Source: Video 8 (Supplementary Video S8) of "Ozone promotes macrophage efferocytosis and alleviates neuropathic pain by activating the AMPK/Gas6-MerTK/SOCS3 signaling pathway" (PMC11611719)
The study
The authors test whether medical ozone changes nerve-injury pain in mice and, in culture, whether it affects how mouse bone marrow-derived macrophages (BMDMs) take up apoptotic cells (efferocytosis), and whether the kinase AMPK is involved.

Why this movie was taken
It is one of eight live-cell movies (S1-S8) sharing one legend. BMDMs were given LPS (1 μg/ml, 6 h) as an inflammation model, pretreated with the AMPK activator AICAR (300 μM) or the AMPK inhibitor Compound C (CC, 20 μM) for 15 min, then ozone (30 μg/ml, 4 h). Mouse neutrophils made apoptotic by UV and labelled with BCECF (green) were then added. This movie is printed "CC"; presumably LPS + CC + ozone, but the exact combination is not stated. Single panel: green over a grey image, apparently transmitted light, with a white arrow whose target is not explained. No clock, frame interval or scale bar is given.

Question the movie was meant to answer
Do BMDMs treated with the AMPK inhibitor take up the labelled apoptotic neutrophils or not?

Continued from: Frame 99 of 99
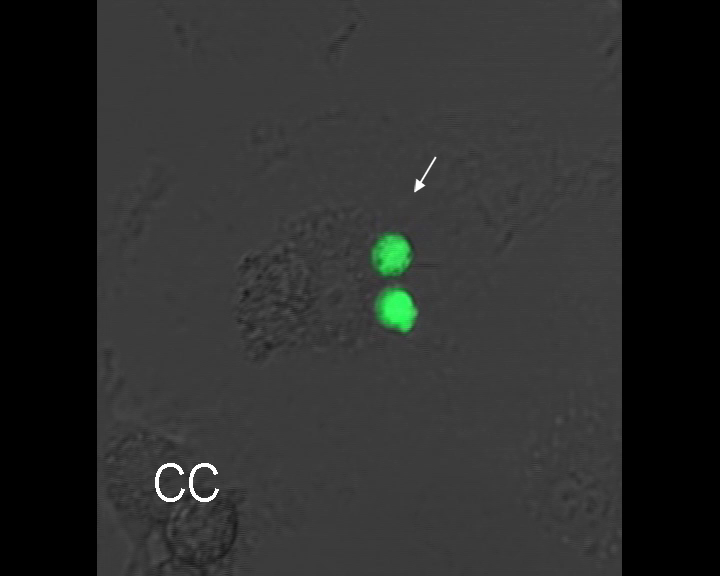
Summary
Macrophages clear apoptotic neutrophils by binding exposed phosphatidylserine, closing a Rac- and actin-driven cup around the corpse, then acidifying the phagosome. Here one macrophage, probably given Compound C without LPS or ozone because a sister movie is printed "LPS+Ozone+CC", stays associated with two BCECF-loaded neutrophils throughout, without visibly engulfing either. No time scale is given, so times are frame numbers. By frame 13 the neutrophils withdraw most projections, round up and touch, probably through residual actomyosin contractility. The corpses share several shifts of the granular body (frames 13–19, 27–31 and 35–39), which suggests attachment; between frames 19 and 35 they also slide alongside it. The macrophage keeps remodelling its membrane: its broad lamella is traceable at frame 43, retracts by 53 and reappears at 76, and a cup-like ruffle rises near frame 57, away from both corpses. Between frames 65 and 76 the neutrophils move in opposite directions, suggesting separate attachments. Both lose BCECF signal over the movie, the outer one about half and the inner one about a quarter. The outer one's loss quickens from about frame 74, is deepest near 81, partly reverses by 89 and resumes by 99. The outer corpse ends near where it began; the inner one ends most of a corpse diameter farther out.

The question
The macrophage shows no demonstrable uptake of either neutrophil, so the movie answers the question only partly. No cup closes around a corpse, neither is carried steadily inward, and both remain at the edge of the granular cytoplasm to the end. In sister movies, macrophages under saline and AICAR take corpses into the granular cell, where their BCECF fades nearly or largely away; under LPS+Ozone+CC a corpse sits at the cell's edge and keeps its signal, as these two mostly do. The saline macrophage also shows the limits of the dye: one corpse stays bright for a while after reaching the cell's interior, and another fades while still refractile at its edge. Brightness therefore does not exclude enclosure, and dimming does not prove it. The outer neutrophil's partly reversed dimming is poor evidence for a maturing phagosome. There is no depth information, and lamella lies beneath or over the corpses, so enclosure before or during the movie cannot be excluded. Prolonged binding without engulfment fits impaired efferocytosis, and AMPKα1 knockdown lowers basal efferocytosis in other work (PMC4447456). Still, one cell per condition cannot attribute this to AMPK, particularly because Compound C also acts independently of it (PMC7059800).

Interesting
First, the macrophage ruffles and spreads while visibly engulfing nothing. Inhibition might spare general actin remodelling but block its coupling to bound corpses. The ruffling is fairly certain; the uncoupling is a guess. Imaging LifeAct and a phosphatidylserine probe in three dimensions, with AMPK-knockout macrophages, would test it.

Second, the macrophage carries both corpses with its own shifts, yet also moves them independently and reversibly (frames 65–76), perhaps through separate tethers on flowing cortex. I am moderately confident of separate attachments, less so of cortical flow. Tracking cortical actin and surface beads, with or without myosin inhibition, plus MerTK or integrin blockade, would separate these from loose rolling.

Third, the outer neutrophil loses BCECF faster and becomes mottled while its neighbour fades only slowly and re-forms a point or lobe. The corpses may be at different stages of death; rotation or a change in height could add the reversible dip. The difference is clear; its cause is not. Ratiometric BCECF, annexin V, a membrane-impermeant DNA dye and z-stacks would distinguish acidification, membrane failure and focus.

